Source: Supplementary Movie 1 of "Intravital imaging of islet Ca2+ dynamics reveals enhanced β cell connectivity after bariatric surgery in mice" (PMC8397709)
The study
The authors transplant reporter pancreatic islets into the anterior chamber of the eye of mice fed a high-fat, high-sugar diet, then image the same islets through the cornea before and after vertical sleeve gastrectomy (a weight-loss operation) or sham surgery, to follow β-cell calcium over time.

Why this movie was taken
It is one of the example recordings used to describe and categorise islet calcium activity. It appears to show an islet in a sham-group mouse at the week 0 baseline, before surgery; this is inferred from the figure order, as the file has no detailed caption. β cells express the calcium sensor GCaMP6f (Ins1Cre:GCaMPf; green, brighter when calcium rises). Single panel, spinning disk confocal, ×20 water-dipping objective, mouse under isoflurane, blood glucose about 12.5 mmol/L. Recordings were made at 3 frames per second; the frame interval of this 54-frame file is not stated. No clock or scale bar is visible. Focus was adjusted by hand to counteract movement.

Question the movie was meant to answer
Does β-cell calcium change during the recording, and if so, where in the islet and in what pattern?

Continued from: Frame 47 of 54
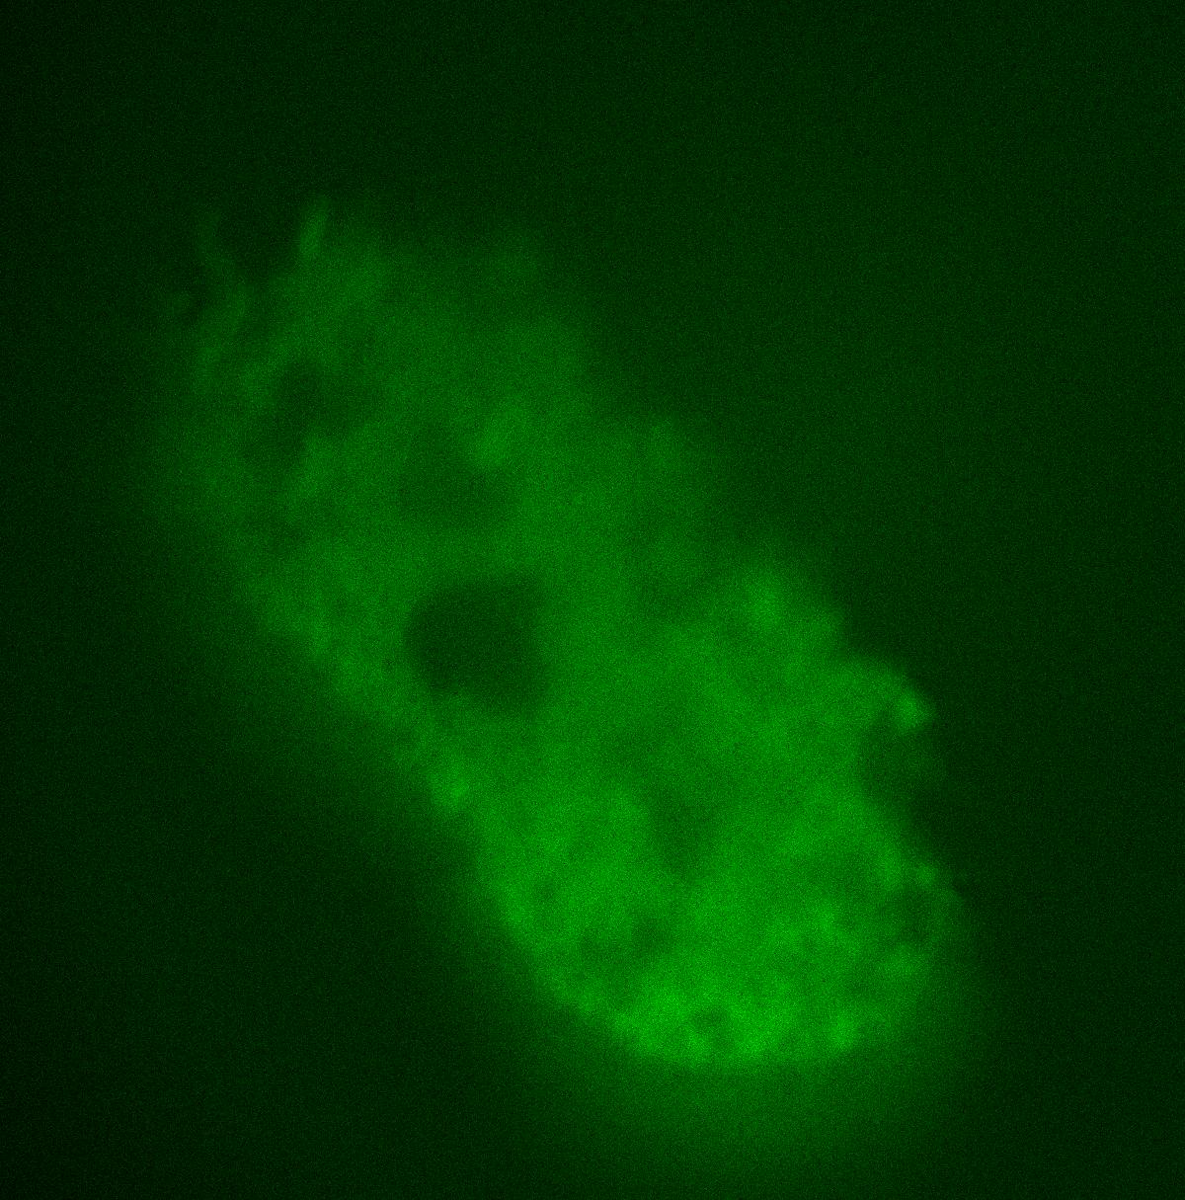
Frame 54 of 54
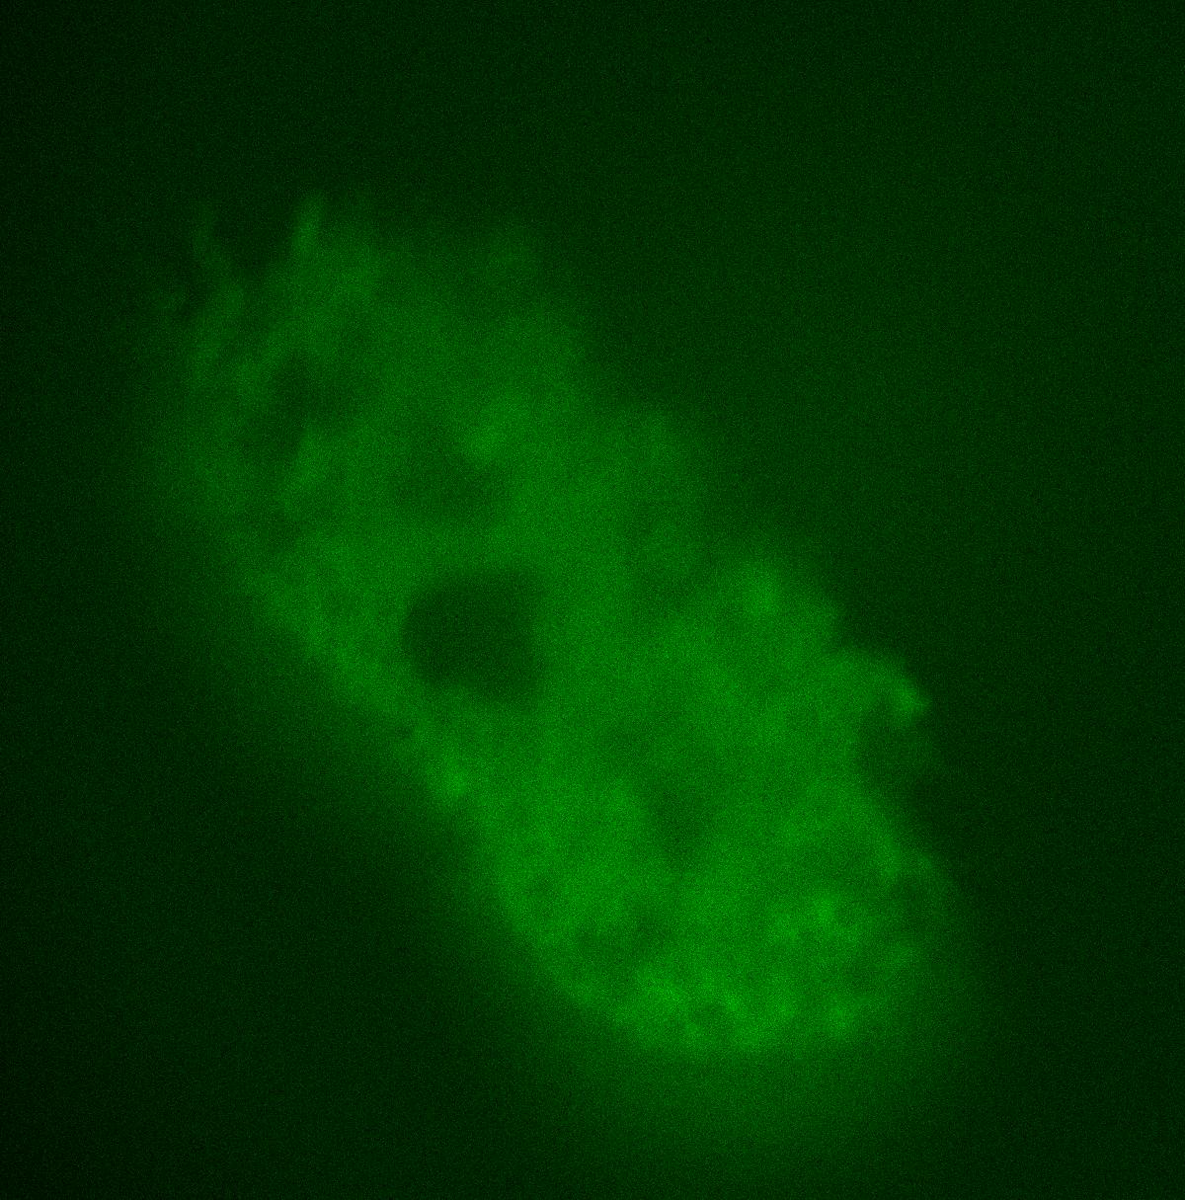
The β cells of the rounded half are close to recovery and settle into a quiet phase, so calcium is low and fairly even across the islet again. GCaMP signal there falls mostly through frames 48 and 49, then slows to about one percent per frame, while the far end barely changes. By frame 54 the far end is at its opening level, but the rounded half is still roughly 10–15% above its own and drifting down, so clearance or the last calcium entry is not quite finished. A fast fall with a flattening tail fits pumps clearing calcium after channel closure. The end margin's lead shrinks to the slight excess it had at the start, so most of it was unfinished clearance; the remainder could be reporter level.

The near return to this level supports reading the opening as a pause between pulses. Glucose presumably remains stimulatory, so KATP or calcium-activated potassium currents probably hold the cells below threshold while ATP and calcium stores reset. The movie thus shows one regional wave that recruited most of the islet and ended unevenly; a single cycle cannot establish a rhythm or a fixed leading region.

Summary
Β cells convert glucose metabolism into electrical firing: ATP closes KATP channels, voltage-gated calcium channels open, and calcium triggers insulin release. Connexin36 junctions can pass depolarization between neighbours. Times are frame numbers because the interval is unstated.

In this islet, GCaMP signal was low and fairly even through about frame 10. Marginal cells by the notch rose first (frames 11–12), followed by the rounded half (13–14) and, more gradually, much of the tissue beyond the central gap (15–18). The far side then fluctuated in patches, peaked at about frames 22–25 and recovered from the far end inward (23–38). The rounded half stayed active and surged again, from its end margin toward the notch (41–43), to about twice its opening level. That half then fell almost together from frame 44 and nearly levelled off by frame 54, roughly 10–15% above where it began.

Coupled depolarization probably carried the rise, sustained firing maintained it, and potassium-channel opening with calcium pumping ended it. Voltage, coupling, metabolism and insulin release were not measured.

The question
Yes, β-cell calcium changes, and the movie answers this clearly for this imaged plane. The pattern is a regional wave that recruits most of the islet but is sustained and strongest in the rounded half. Frames 11–14 show the start and advance, 15–18 the spread beyond the gap, 19–25 its unsteady activity there, 23–38 the earlier far-side recovery, 41–43 the surge confined to the rounded half, and 44–54 its return to near the opening level.

It answers only partly whether this is a repeating pattern: one cycle cannot establish a rhythm or a fixed leading region. Speed and duration cannot be given, and one baseline islet says nothing about surgery. Focus shifts and brief whole-field brightness changes limit small differences, not the main regional pattern.

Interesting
1. Recovery does not follow the order of recruitment: the far side joins late yet switches off early. In isolated mouse islets, leading cells are described as both depolarizing and repolarizing first (PMC11820133). The reversal here could mean a regional gradient in excitability, glucose metabolism or coupling. I am confident of the order, unsure of the cause. Imaging ATP or voltage with calcium, and mapping connexin36 coupling, would help separate these.

2. The surge at frames 41–43 stays in the rounded half. The far side may have been refractory or poorly coupled; its patchy, out-of-step activity earlier fits weak coupling but does not prove it. Fading before it could spread is less likely but possible. I am fairly confident of the confinement. Optogenetically stimulating the rounded half at different delays after a wave would test refractoriness; dye transfer or photobleaching recovery across the gap region would test coupling.

3. The rise starts in a small marginal group by the notch, but the later surge starts at the end margin. In isolated islets, leading cells lie at the periphery and change over time (PMC11820133), which fits both starts. The first group could be early-responding cells, or the wave may have entered from another depth. My confidence in a true initiating site is low. Repeated volumetric imaging, then silencing or ablating that group, would test it.

